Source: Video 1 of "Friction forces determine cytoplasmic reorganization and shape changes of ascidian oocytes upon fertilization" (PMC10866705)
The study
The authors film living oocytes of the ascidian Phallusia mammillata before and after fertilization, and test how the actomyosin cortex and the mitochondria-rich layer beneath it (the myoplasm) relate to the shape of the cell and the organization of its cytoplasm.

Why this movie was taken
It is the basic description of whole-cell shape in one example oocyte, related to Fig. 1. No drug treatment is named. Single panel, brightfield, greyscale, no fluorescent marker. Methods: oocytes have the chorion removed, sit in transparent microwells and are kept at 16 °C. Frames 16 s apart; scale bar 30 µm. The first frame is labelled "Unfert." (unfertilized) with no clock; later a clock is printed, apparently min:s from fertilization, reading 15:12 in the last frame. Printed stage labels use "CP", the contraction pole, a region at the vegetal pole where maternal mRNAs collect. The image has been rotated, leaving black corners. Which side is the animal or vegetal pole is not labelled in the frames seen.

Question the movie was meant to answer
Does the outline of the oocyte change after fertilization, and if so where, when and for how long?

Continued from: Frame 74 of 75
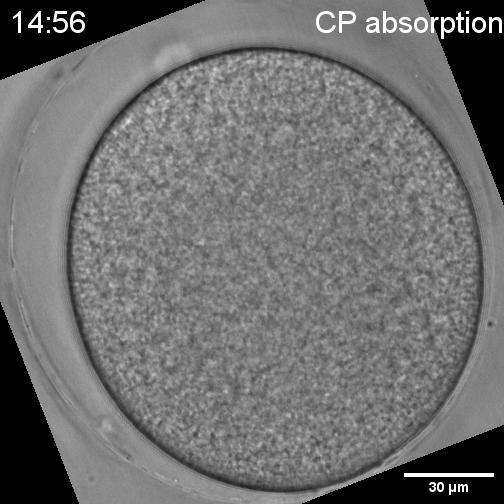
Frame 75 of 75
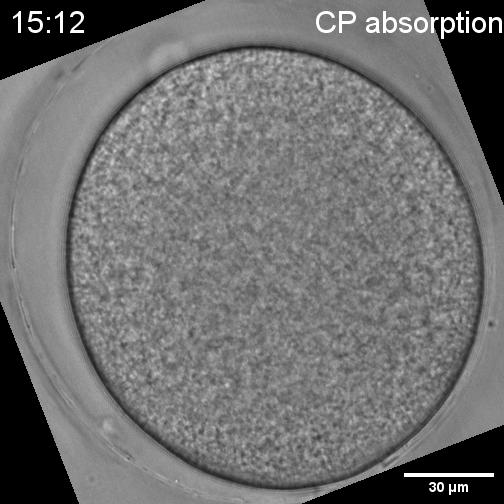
The egg ends nearly round outside but not at rest inside: in the last 16 s axial granules turn and move nearly 3 µm toward the animal pole while flank granules hardly move. The same reversal opened both earlier contractions, so a third one may be starting, although one interval cannot establish it. The outline has barely responded: length stays near 148 µm and girth near 139 µm, the vegetal outline is smooth, and both poles shift less than 1 µm animalward. The pale body stays against the animal shoulder, modestly supporting an attached polar body, although no connection is resolved.

Over the whole film, this egg deforms in three overlapping episodes. A fast whole-cell stretch peaks near 01:36 and is largely reversed by 03:28. A slower vegetal bulge grows to about 07:00–08:00 and merges into the cell by about 10:40. A second, weaker stretch peaks near 12:00 and rounds up by about 13:20. Axial cytoplasm streams animalward when each contraction begins and vegetalward afterwards, including while the bulge grows. That fits repeated brief cortical contractions with a longer-lived local process between them, perhaps buckling of compressed myoplasm. The final outline is within about 2 µm of the unfertilized one. Outline and granule motion alone cannot separate cortex from myoplasm mechanics.

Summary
The egg begins with its actomyosin cortex and cytoplasm apparently in mechanical balance, nearly round at about 146 × 139 µm. From 00:16 it stretches, fastest around 01:04, to about 163 × 135 µm by 01:36. The probable vegetal half tightens into a cone while the animal cap is pushed out and granules on the axis stream animalward. This fits the vegetalward cortical contraction known in ascidians (PMC8884010), though cortical flow itself is not visible here. The stretch reverses by 03:28, when the egg is briefly rounder than at the start.

The axial stream then turns vegetalward and a slower, local bulge, the contraction pole, grows until about 07:00–08:00. A finer-textured layer, probably myoplasm with actin-rich cortex, thickens inside it. This is consistent with a compressed layer buckling outward, with inflowing cytoplasm a possible contributor. From about 08:16 the bulge spreads, yolk moves in and its shoulders fill out. The whole cell meanwhile stretches again from about 09:20, to roughly 159 × 134 µm by 12:00. Axial granules stream animalward again from about 11:28, the cell rounds up abruptly at 12:16–12:48, and the vegetal outline is smooth by about 13:36. A vegetalward return stream follows, and it reverses once more in the last interval. The egg ends near 148 × 139 µm. Cortical and myoplasm mechanics cannot be separated by outline and granule motion alone.

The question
Yes, for this egg, and clearly. The outline changes first across the whole cell, from 00:16 to 03:28, peaking at 01:36 (frames 11–23; compare 1 and 16). It then changes mainly at the vegetal end: a bulge emerges around 03:28, is distinct by 04:32 (frame 27), reaches its height between about 07:00 and 08:00 (frames 36–40) and has merged into an egg-shaped cell by about 10:40 (frames 49–58). A second, weaker whole-cell stretch builds from about 09:20 to 12:00 and reverses by about 13:20 (frames 53–68).

Comparing frames 1 and 75 directly, length differs by only about 2 µm and girth by about 1 µm, so the shape is nearly recovered, though the interior is still moving. One egg in one plane cannot show variability or cause, and the well wall may limit the bulge.

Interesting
1. The contraction seems to repeat. Axial granules stream animalward from 00:16, again from 11:28, and once more at 15:12, with vegetalward return flow in between. Repeated calcium waves, known in ascidian eggs, could trigger each one. The streams are fairly certain, the second contraction likely, the third tentative, and the calcium link a guess; a labelled egg from the same study also regathers vegetal actin and myosin near the second. Image calcium, actin and yolk together over 30 min.

2. The egg narrows and its animal cap rises at about 09:36, as a pale body, probably the first polar body, appears beside it and stays to the end. Meiotic exit may retension the cortex. The timing is fairly certain, the link weak. Image spindle and myosin together, and block meiotic exit.

3. The first contraction is lopsided: at 01:36 one vegetal flank is nearly straight and the other rounder. Off-axis sperm entry could start contraction on one side. The asymmetry is fairly certain, but tilt may contribute and the cause is a guess. Label sperm DNA and cortical actin, and film in three dimensions.

4. The finer-textured layer deepens from about 7 µm to nearly 20 µm, then gives way to coarse granules while the tip stays put and axial yolk moves toward it. Yolk probably mixes in or displaces the layer, and myoplasm may spread along the cortex. Confidence is moderate for the inflow and low for the myoplasm. Track labelled mitochondria and yolk, and repeat in wider wells.

